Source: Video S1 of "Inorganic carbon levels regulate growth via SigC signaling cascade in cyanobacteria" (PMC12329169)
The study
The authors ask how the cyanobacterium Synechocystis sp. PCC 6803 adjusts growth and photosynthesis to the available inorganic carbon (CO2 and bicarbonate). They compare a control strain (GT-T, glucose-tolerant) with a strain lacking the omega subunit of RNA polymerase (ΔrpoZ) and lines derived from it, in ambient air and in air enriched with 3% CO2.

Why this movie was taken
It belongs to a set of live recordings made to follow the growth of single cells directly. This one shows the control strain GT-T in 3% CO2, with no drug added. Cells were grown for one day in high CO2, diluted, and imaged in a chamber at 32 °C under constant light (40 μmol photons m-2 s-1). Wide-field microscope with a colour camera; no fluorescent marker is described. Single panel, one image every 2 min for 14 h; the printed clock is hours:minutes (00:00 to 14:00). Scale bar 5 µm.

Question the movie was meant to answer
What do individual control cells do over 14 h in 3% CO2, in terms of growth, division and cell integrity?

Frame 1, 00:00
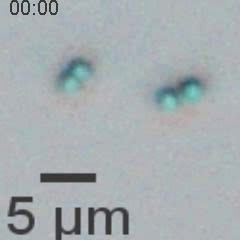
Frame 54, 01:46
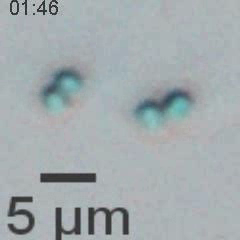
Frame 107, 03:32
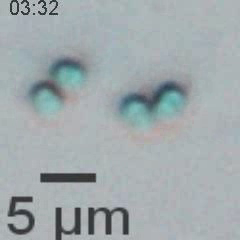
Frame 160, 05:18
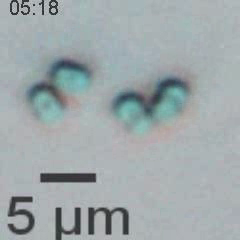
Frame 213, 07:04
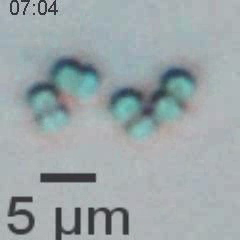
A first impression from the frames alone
Left sister cells snap apart within one or two frames after hours of slow widening. Frames and notes: centre spacing creeps to about 2.2 µm by 02:12, jumps to about 2.8 µm at 02:14, reaches 3.0 µm at 02:16, then widens slowly. Steady growth cannot supply this step. Known: sisters in Synechocystis have been described moving apart over 10-20 min (PMC5310064), so this is faster. Inference: the last septal wall or outer envelope fails mechanically under stored turgor stress after hydrolase thinning. A pair tilting flat onto the substrate could exaggerate the jump.

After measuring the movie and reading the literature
Two of six Synechocystis sister pairs jump apart
In one time-lapse of a dividing cyanobacterium, two of six tracked cell pairs jumped 0.4-0.6 µm further apart between two images taken 2 min apart; whether a shared wall broke or the pair just toppled flat could not be tested.

What would settle the cause, imaging in depth with a labelled wall or membrane, cannot be done on these files. What can be said is that two of six tracked pairs in this movie jump apart.

Synechocystis divides by slow pinching, and sisters usually stay in contact. In the left starting pair the cell centres creep from 1.46 to 2.26 µm over 2 h 12 min, then stand at 2.87 µm in the next image, 2 min later. The step is about eleven times the frame-to-frame scatter. The neighbouring pair does not step, the background does not change, and the frame is not a compression key frame. The lower cell stayed; the upper moved along the pair's axis, and a complete dark boundary appeared between them. At frame 267 the upper-right sisters jump from 2.93 to 3.30 µm, again with one cell moving. Four other pairs show no sustained jump in the windows tracked.

Toppling is a serious rival. A 38 degree fall would give the main jump. The moving cell alone brightens lastingly, the pair's integrated absorption rises at the jump, and the final spacing is no more than contact. In three sibling movies, S2, S4 and S6, sudden rearrangements look like toppling or unstacking. Against it, the pair's peak absorption falls only 5%, compared with 27% in S2, though this test is weak.

One of five other movies gives a measured in-plane case. In S5 sisters that look flat step from 2.66 to 2.94 µm and later from about 3.1 to 4.0 µm in two frames. Tilt alone is unlikely to do that. But the cluster was already shifting about 10 min before the first step, the moving cell swung towards a neighbour at the second, and the comparison pair widened too, so pushing or motility may share in it.

I infer that an attachment gave way, perhaps with settling, at about 50%, and pure toppling at about 40%. That a wall or membrane failed under turgor is untested.

The source passages, Fig. 5b and Fig. S10 report division and lysis, not the manner of parting. The nearest paper describes Synechocystis sisters moving apart over 10-20 min; the single-interval step after slow widening is what is left as new. Fast mechanical separation is known in some Gram-positive bacteria and was not seen in the Proteobacteria examined; a membrane stretch-and-snap has been proposed in Myxococcus. The jump is real in two pairs; its cause is open.

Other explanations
1. Pair topples flat with no break at that moment: about 40%.
- FOR: 2.26 to 2.87 µm needs only about a 38 degree tilt; one cell moves, one stays; the moving cell alone changes brightness; toppling or unstacking is the apparent event in 3 sibling movies (S6 frames 302-305; S4 frames 149-151; S2 around frames 36-38, peak red optical density 0.331 to 0.243).
- AGAINST: in the main movie the 98th-percentile red optical density falls only 0.326 to 0.311 (a different statistic and affected by focus, so a weak test), and the two cells show no strong focus difference beforehand.

2. Twitching, flow or pushing by neighbours: about 8%.
- FOR: sisters moving apart is described in Synechocystis; S5 shows cluster rearrangement.
- AGAINST: axis kept, no continued wandering, neighbouring pair unaffected.

3. Compression, drift or focus jump of the whole frame: about 2%. Neighbours and background do not step.

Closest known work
Nearest: PMC5310064 (opened; Synechocystis in microfluidics). Same: some sisters move apart after cytokinesis, more often isolated doublets. Differs: over 10-20 min, to gaps of a few microns, with about 10-min imaging resolution mentioned. What is left as new: the main step falls within one 2-min interval, after hours of slow widening, and ends at about contact, in 2 of 6 pairs. Their coarser sampling does not contradict this.

PMC4999543 (opened in passages). Same: sudden mechanical daughter separation. Differs: millisecond-resolved, in Staphylococcus, Macrococcus and Actinobacteria; not seen in the Proteobacteria examined; no cyanobacterium in the passages returned.

PMC12132463 (preprint, opened in passages). Same: a proposed stretch-and-snap of the outer membrane in a Gram-negative. Differs: Myxococcus; the snap was not captured.

PMC12607732 (S. aureus stress-trigger model; abstract only, not opened).

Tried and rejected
- Whole-frame residual (a check failed on a software argument): dominated by key-frame spikes; replaced by pair tracking.
- Optical density as a tilt test: 27% drop in S2, 5% in the main movie, but different statistics and focus-dependent; not decisive.
- Pair tracking in S2: noise 0.49 px and several 2-px steps; cannot time the jump reliably.
- Searches for rapid separation in cyanobacteria gave nothing closer than PMC5310064.
- No tool calls remained for the revision, so S3, S7, S8 and untracked windows stay unchecked.

